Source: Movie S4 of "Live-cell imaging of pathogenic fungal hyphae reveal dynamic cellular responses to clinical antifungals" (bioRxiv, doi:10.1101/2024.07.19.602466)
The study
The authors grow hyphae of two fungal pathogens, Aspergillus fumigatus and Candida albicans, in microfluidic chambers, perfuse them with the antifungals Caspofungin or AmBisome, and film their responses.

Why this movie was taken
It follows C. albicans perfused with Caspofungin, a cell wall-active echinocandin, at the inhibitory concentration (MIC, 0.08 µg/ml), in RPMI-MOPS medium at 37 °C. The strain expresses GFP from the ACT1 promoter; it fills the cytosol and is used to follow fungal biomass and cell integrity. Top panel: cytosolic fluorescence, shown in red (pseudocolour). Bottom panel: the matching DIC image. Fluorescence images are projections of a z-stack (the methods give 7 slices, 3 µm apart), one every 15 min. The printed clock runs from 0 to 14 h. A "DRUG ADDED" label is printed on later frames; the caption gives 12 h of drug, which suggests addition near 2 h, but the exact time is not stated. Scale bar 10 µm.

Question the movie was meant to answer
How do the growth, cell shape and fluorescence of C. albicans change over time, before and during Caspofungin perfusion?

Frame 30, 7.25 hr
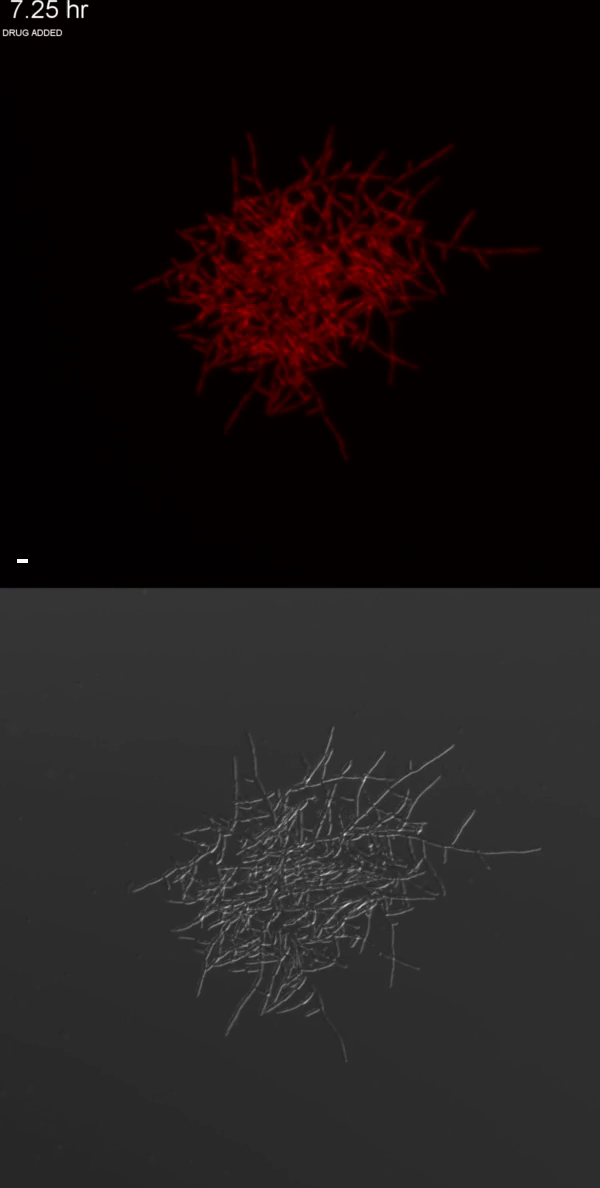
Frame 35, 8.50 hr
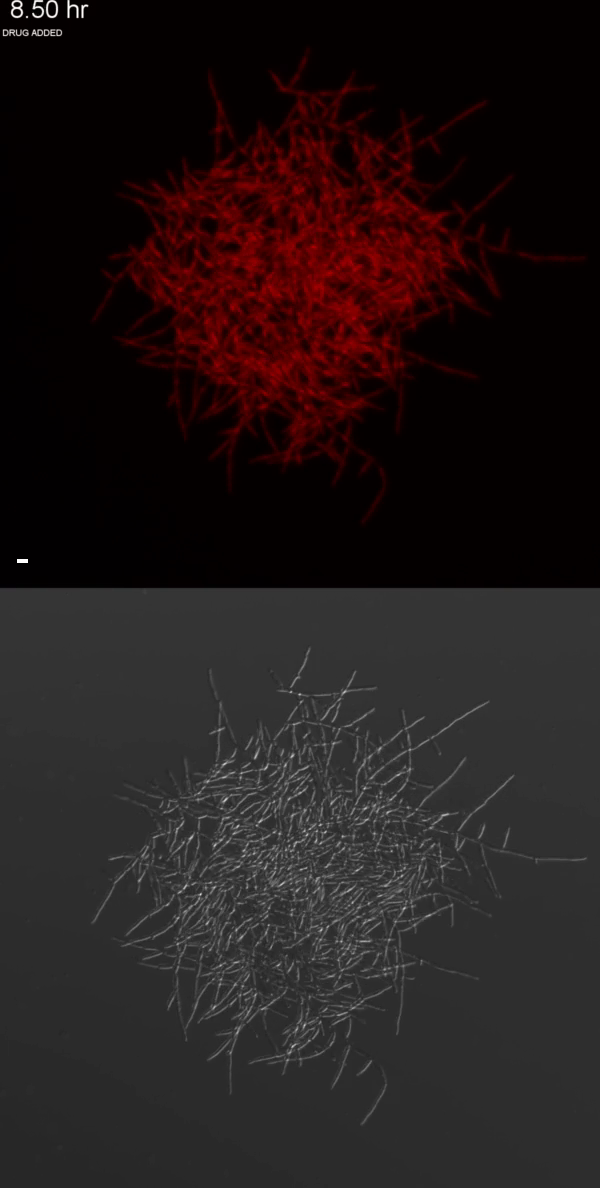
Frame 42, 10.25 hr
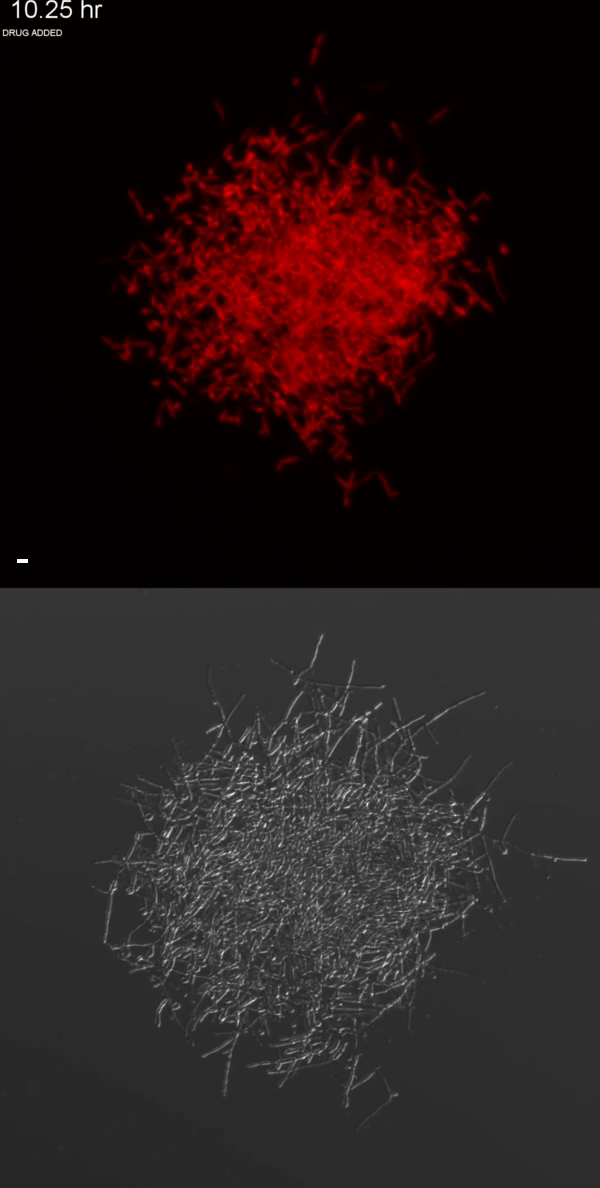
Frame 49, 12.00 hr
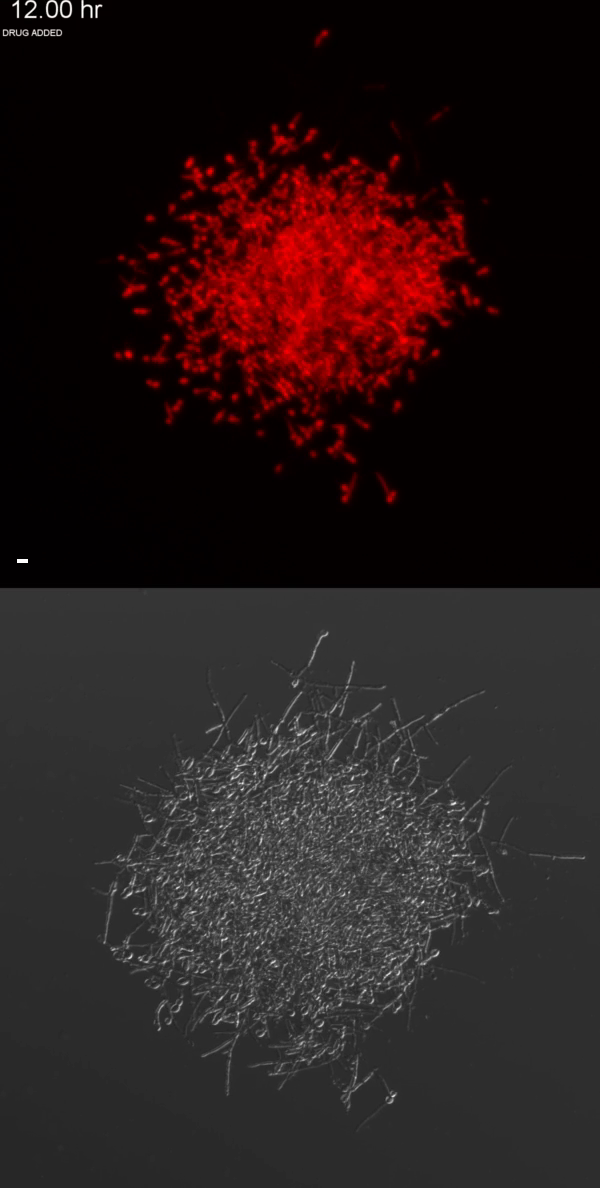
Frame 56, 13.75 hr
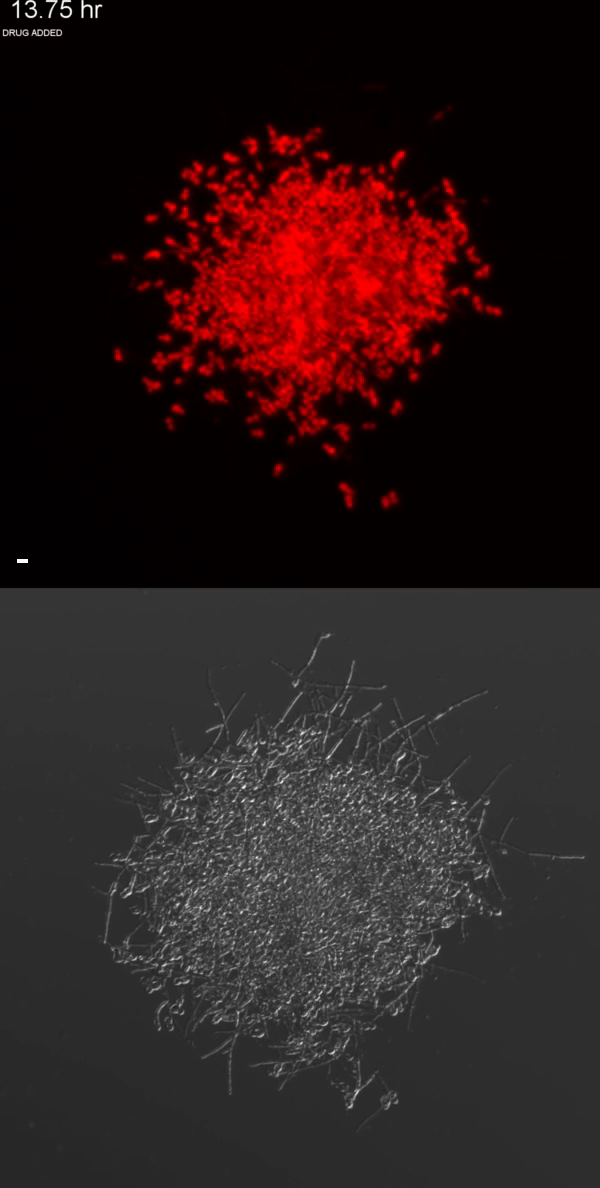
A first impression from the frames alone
Surviving compartments may contract and then partly re-expand: short and bright at 10.0-10.25 h, longer and dimmer rods at 10.75 h. Seen: peripheral GFP segments shorten from rods (9.5 h) to bright stubby bodies or dots (10.0-10.25 h). By 10.75 h the left and lower edges again show many longer, dimmer rods, and overall GFP is weaker and smoother. Brightness therefore goes up, down and up again, which the notes do not describe. Inference: cytoplasm may shrink away from the ends of compartments, concentrating GFP, and then refill, as in a transient osmotic or turgor crisis. Some of the GFP-area loss counted by 10.25 h would then be reversible contraction rather than lysis. A refocus, exposure change or z-stack shift between 10.25 and 10.75 h is a serious alternative. The early part of this movie already shows defocus.

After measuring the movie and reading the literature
The apparent cell re-expansion is a display artefact
The fungal cells did not visibly refill: the dimming and lengthening reported at 10.75 h is absent from the movie's pixels and can be recreated by giving two sets of still images different brightness scales, while the movie shows filament segments going dark and staying dark.

Caspofungin weakens the fungal wall, so it was reasonable to ask whether GFP-filled compartments shrink and then refill. The first reader saw peripheral rods become short, bright bodies by 10.25 h, then look longer and dimmer at 10.75 h. The first half is real. The second is not in the pixels.

Three limits come first. The movie cannot say why a compartment goes dark, because it has no membrane marker and a frame only every 15 min. Its fluorescence is a standard-deviation projection of registered stacks, so summed brightness is not a GFP amount. How the first reader's sheets were scaled is inferred.

Of 36 peripheral patches that were lit at 9.5 h and dark at 10.25 h, none regained half their brightness at 10.75 h, and five regained over a quarter. By pixel, 3.0% relit, against 100% for a synthetic re-expansion and 17-31% in the growing, shifting untreated hyphae of Movie 2. None of seven tracked objects became longer and dimmer. The bright end of the signal rises steadily, with flat background and steady DIC sharpness. Small contrary changes exist: about 1% dips at 10.5 h, and a longer pooled length at one threshold, accompanied by brighter and wider objects.

The illusion can be recreated. The contact sheets break between frames 42 and 44; scaling each block to its own brightest values makes frame 44 look dim, and a common scale removes the step.

What is seen is mostly one-way. Among 40 patches chosen for going dark between 9.5 and 10.5 h, 36 lost at least half of the drop in one frame and 38 kept over half of their DIC texture; none regained half brightness by 11.0 h. Some losses were slower: one left-flank shaft faded over five frames. Lysis is the likely cause but is inferred; lasting retreat of cytoplasm within the wall would also leave a DIC outline, and one of seven tracked rods shortened at nearly constant peak. I withdrew an earlier single-hypha box because it mixed two segments.

Movie 2 shows the same one-way loss followed by budding bodies, with 0.7-2.4% relighting. Movie S5, a weaker test, gives 2.4-8.4%.

The preprint reports lysis followed by isotropic budding and names Movie S4 for protected budding in the dense centre. The journal version agrees, and a word search there found no contraction or refilling. Nothing new remains. Area lost by 10.25 h did not return by 10.75 h; its later rise to 67,122 px by 14 h accompanies enlarging bodies, so these data do not support recasting the loss as reversible contraction.

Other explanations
(a) Reversible contraction and refilling across the colony periphery. Against: 0 of 36 patches, 0 of 7 tracks. For, weakly: 5 of 36 patches regained over a quarter, which growth or movement of neighbours could also give. Probability 0.02. 
(b) Refocus or exposure change at 10.25-10.75 h. Against: flat background, steady DIC sharpness, no intensity step. The steady registration does not count against a lateral stage shift, since the stacks were registered. Probability 0.01. 
(c) Permanent retreat of cytoplasm within an intact wall. For: 1 of 7 tracked objects shortened from 22 to 14 px between f44 and f46 at near-constant peak; walls persist in 38 of 40 dark patches, which fits retreat as well as lysis; and the left shaft dimmed over several frames, not at once. Against: 36 of 40 patches lost most signal in one step, though a fast retreat would do so too. Not separable from partial lysis here. Probability 0.12 as the main process.

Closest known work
PMC12884456 (opened in passages; journal version of this study, its Fig 4 caption seen in part, image not available to me): same experiment. Same as here: en-masse tip lysis, then isotropic budding in the remaining viable elements, 2.5-4.5 h from first to complete tip lysis. A search there for contract, shrink, retract, plasmoly and re-expan returned no passage describing such an event. Left as new: nothing, since the re-expansion is not in the pixels. 
PMC11482207 (not opened; abstract opening): C. albicans compartments swell inside macrophages; different cause. 
PMC13321839 (not opened; abstract opening): echinocandin tip lysis in A. fumigatus; other fungus.

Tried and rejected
Focus or exposure change: no step. Objects that lengthened and dimmed: 0 of 7; 18 of 25 could not be followed because they merged or vanished. Relighting pixels: 3.0%, with a synthetic control at 100%. The same test in Movie 2 gives 17-31% in the untreated panel, where hyphae grow and shift, 0.7-2.4% with caspofungin and 0-2.9% with AmBisome; it therefore detects real return of signal, though not specifically re-expansion. Conservation of GFP during shortening: first tried with one box on the left hypha (213 to 67, then up to 105). Splitting it showed that the box mixed a dying shaft (97 to 4) with a separate lower rod that brightened and then vanished at f48, so I withdraw that box as a conservation test. The standard-deviation projection also rules out a strict one.

